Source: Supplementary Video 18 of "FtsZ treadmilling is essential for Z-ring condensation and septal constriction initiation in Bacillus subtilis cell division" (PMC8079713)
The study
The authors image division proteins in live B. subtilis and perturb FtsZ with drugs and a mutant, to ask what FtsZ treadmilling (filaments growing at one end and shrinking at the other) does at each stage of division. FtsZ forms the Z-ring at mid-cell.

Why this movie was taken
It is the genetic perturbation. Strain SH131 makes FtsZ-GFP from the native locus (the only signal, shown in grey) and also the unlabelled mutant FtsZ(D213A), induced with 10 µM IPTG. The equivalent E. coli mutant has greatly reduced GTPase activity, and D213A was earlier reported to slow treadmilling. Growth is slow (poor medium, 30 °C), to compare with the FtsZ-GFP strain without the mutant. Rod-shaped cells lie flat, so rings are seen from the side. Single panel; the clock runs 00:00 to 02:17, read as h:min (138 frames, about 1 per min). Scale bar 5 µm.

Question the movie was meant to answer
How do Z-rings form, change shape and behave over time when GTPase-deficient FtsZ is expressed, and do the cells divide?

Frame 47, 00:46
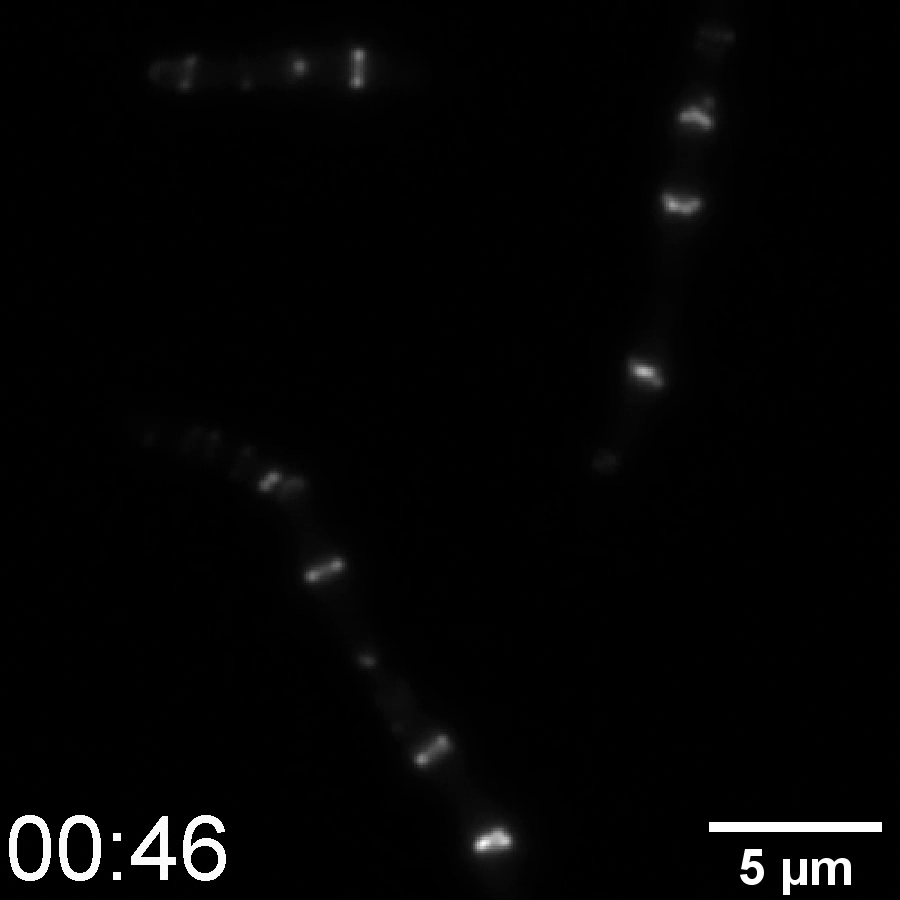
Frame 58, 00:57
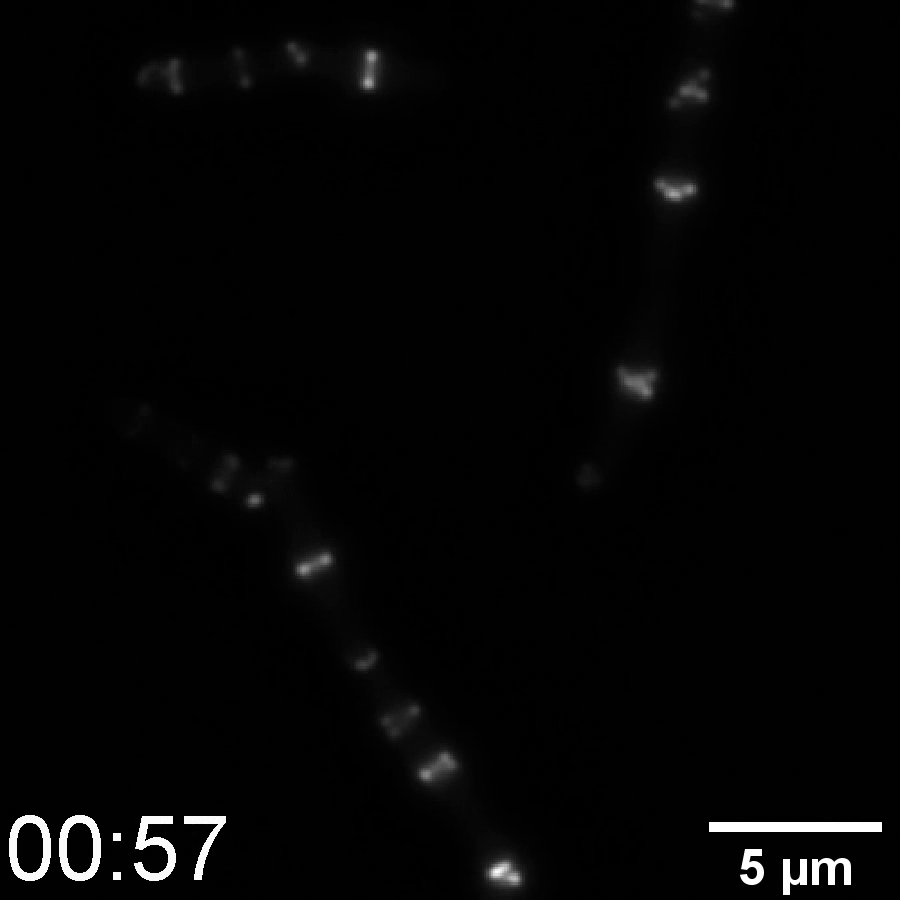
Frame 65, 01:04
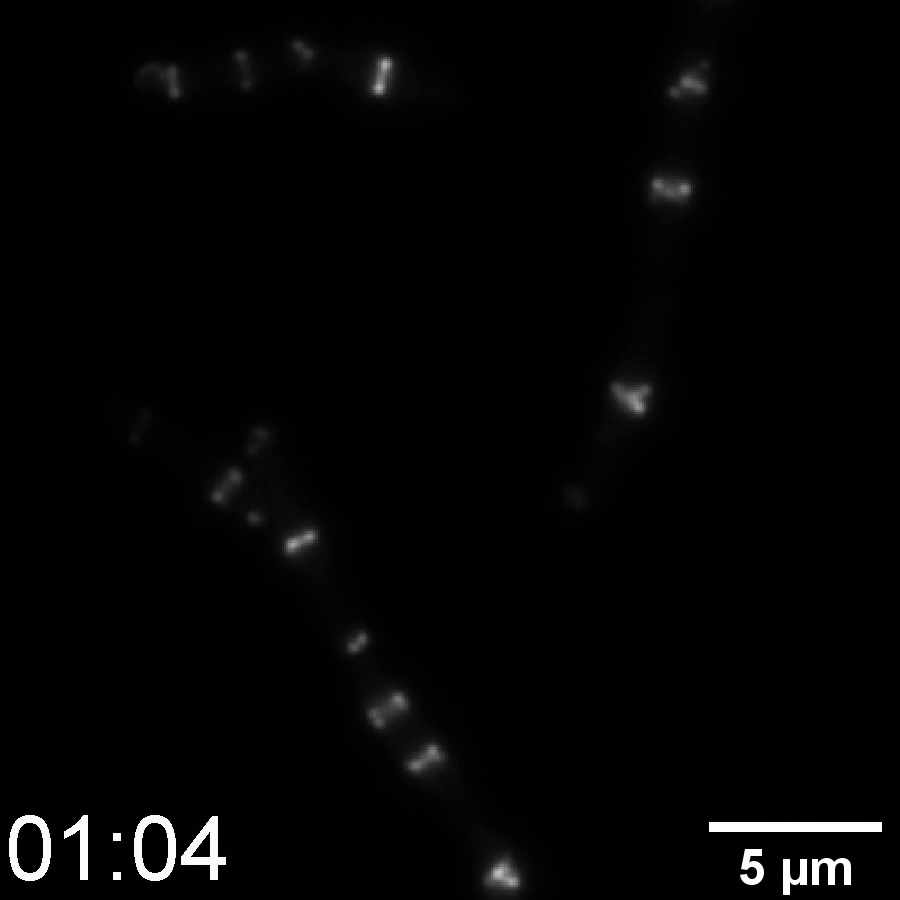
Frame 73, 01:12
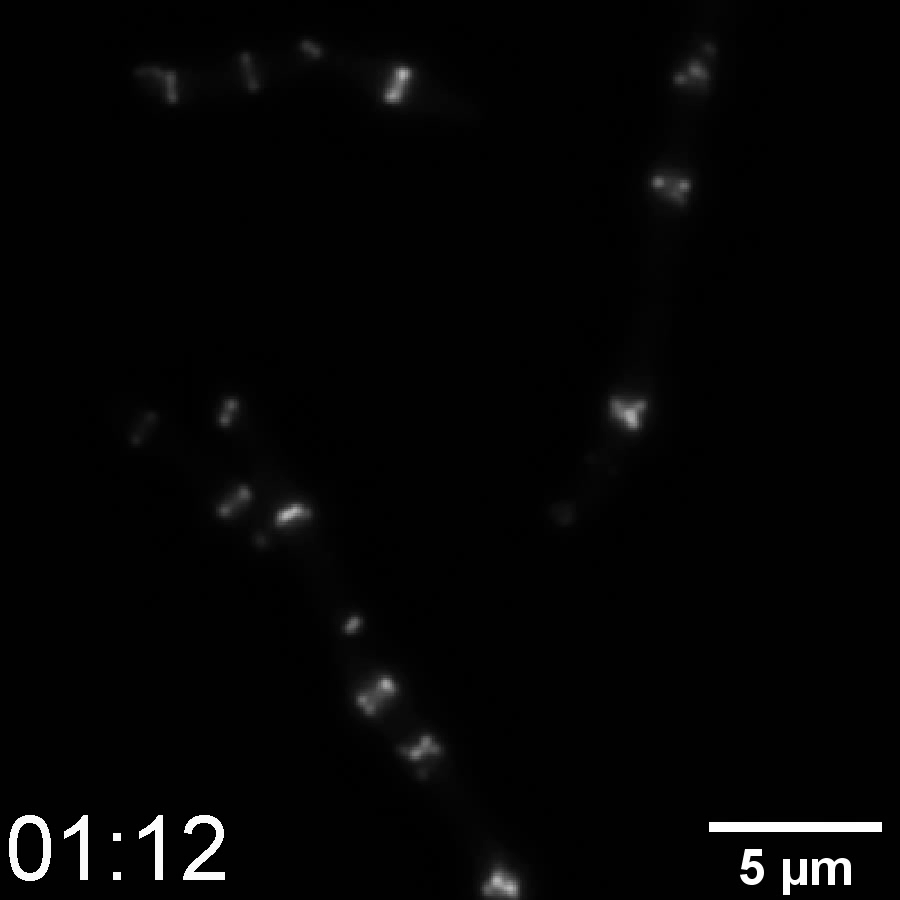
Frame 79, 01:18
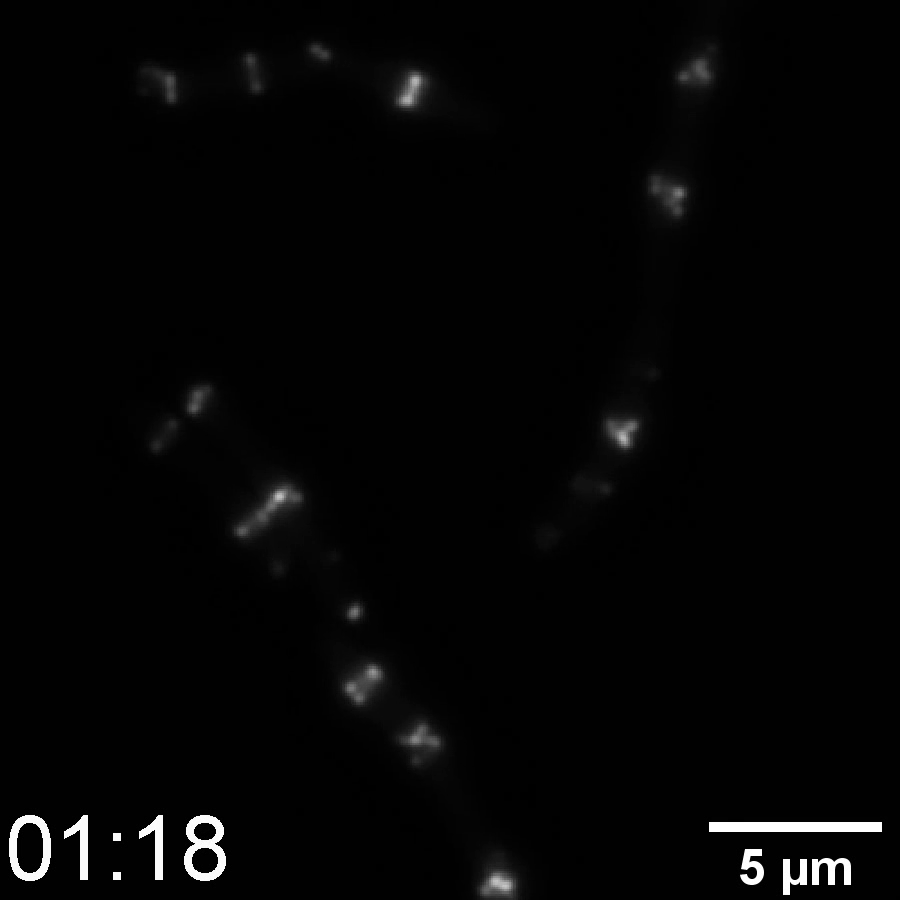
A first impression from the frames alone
FtsZ reassembles into small bars at probable new poles and persists for tens of minutes. Seen: the second-site ring fades to a faint spot by 00:39-00:46, then FtsZ there increases again into a crescent (00:54-00:57) and a bar about 0.4 µm across (01:04), which contracts to a spot and lingers to about 01:40. At the first site, a diffuse patch (00:57) condenses into a two-spot bar about 0.5 µm across (01:12), and traces remain at 02:17. This is fade followed by regrowth, so slow clearing alone does not explain it. Known: Min removes FtsZ from new poles in B. subtilis, and some GTPase-deficient FtsZ alleles in E. coli resist MinCD. Inference: mixed filaments may resist Min and form polar mini-rings. A septum that had not fully closed could look similar.

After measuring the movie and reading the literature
Division protein regrows at freshly made cell ends
In one field of bacteria making a slow form of the division protein FtsZ, FtsZ rose again at 2 of 4 finished or nearly finished division sites, once clearly on a cell end that had already separated, whereas it fell away without returning at 4 clearly measurable sites in cells without the slow form.

The deciding tests are missing: there is no membrane dye, Min marker or uninduced control for these sites, and only one field of the mutant. What follows separates what is seen from what is inferred.

After a B. subtilis cell divides, FtsZ left at the two new ends is normally dismantled, largely through Min, and reused at the next mid-cell. The first reader saw FtsZ come back as small bars at such sites in cells that also make GTPase-deficient FtsZ(D213A).

Seen: I followed four closing sites. FtsZ rises again at two. At site 2 it falls to about a quarter of the ring, stays flat for about 20 min, doubles, and narrows from 0.36 to 0.25 um. At site 1 two foci part on separately moving cell ends; one fades, the other rises three- to five-fold in about 20 min and becomes a two-spot bar. Site 3 holds roughly 45% of its signal for about 45 min and then decays, without clear regrowth. Site 4 cannot be read, because a new ring forms close by.

Cells without the mutant, in slow growth, lose FtsZ without regrowth in four of six measured closures. The other two fall but are crowded by new filaments and are not clean. The numbers are small, part of the control is in a different chamber, and wild-type poles are known to hold FtsZ for a while.

Inferred: site 1 argues for FtsZ recruitment onto an already separated pole, because the two ends move independently. Site 2 does not: its bar spans the chain and shrinks before the cells part, so completion of a slow septum is about as likely. Slower constriction with D213A (Supp. Fig. 21) makes that credible. Reduced Min sensitivity is one possible cause, suggested by min mutants and by other low-GTPase, MinC-resistant ftsZ alleles. Slow turnover alone (Supp. Fig. 16) or extra FtsA from the ftsAZ cassette remain open.

The paper's D213A text and Supp. Figs 16, 17, 18 and 21 treat treadmilling, condensation, shape and constriction time; none follows FtsZ after division. The nearest known result is polar persistence in minD cells (PMC7078482). What is left as new is one clear event, and one possible event, of regrowth at a completed site in cells with the Min genes not deleted. It is a modest lead, worth a membrane-dye and MinC/DivIVA repeat with and without inducer.

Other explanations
1. Septum not yet closed, second ring completes it. Site 2: about 50%; the bar spans the chain, contracts, and the cells part afterwards at about f82-88. Constriction is slower with D213A (Supp. Fig. 21). Does not fit site 1.

2. Slow turnover only, no Min-specific effect. Fits site 3 and the fading half of site 1, and the slower treadmilling in Supp. Fig. 16. Does not by itself explain the rises. About 25%.

3. Excess FtsA or total FtsZ from the ftsAZ cassette. Untested; about 15-20%.

4. Normal transient polar FtsZ. Known in wild type; against it, 4 clean controls lose signal without regrowth. About 15%, given the few controls.

5. A next-round or near-polar new ring taken for a remnant. Live for site 4; less so for sites 1-3, where separate new rings are visible. About 10% for site 1.

6. Focus or tracking artefact: about 5%.

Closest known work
Nearest, opened: PMC7078482. FtsZ stays transiently at wild-type poles; in minD mutants it is split to both daughters, persists indefinitely and fluctuates. Left as new: regrowth on a separated pole with the Min genes not deleted and FtsZ(D213A) expressed.

Opened: PMC2844427, divisome proteins retained, not reassembled, on young poles without Min. PMC2920321, B. subtilis ftsZ alleles resistant to MinC, some with low or no GTPase activity; not D213A. PMC7858058, Noc holds FtsZ at the post-division pole for Min to disassemble.

Abstract opening only: PMC3618327. Cited but not opened: Bisson-Filho 2017, Gregory 2008.

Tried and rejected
Wide-aperture tracking of site 2 and its values after f84: tracker jumped to a neighbouring band. Dim cytoplasm as a septum test: too few grey levels to show a membrane. First crop of the top chain missed the site. A check failed on a code error; rerun as a check. Video 17 rejected as control: about 10 min before drug. Site 4 and the right-chain tip spot not counted as support. Two of three Video 1 closures not usable as clean controls: one ended at 46,000-58,000 from 148,000, amid new filaments. My first version said all three Video 1 divisions cleared by eye and that persistence was 3 of 3; both are narrowed here. Searches found no report of D213A polar bars.

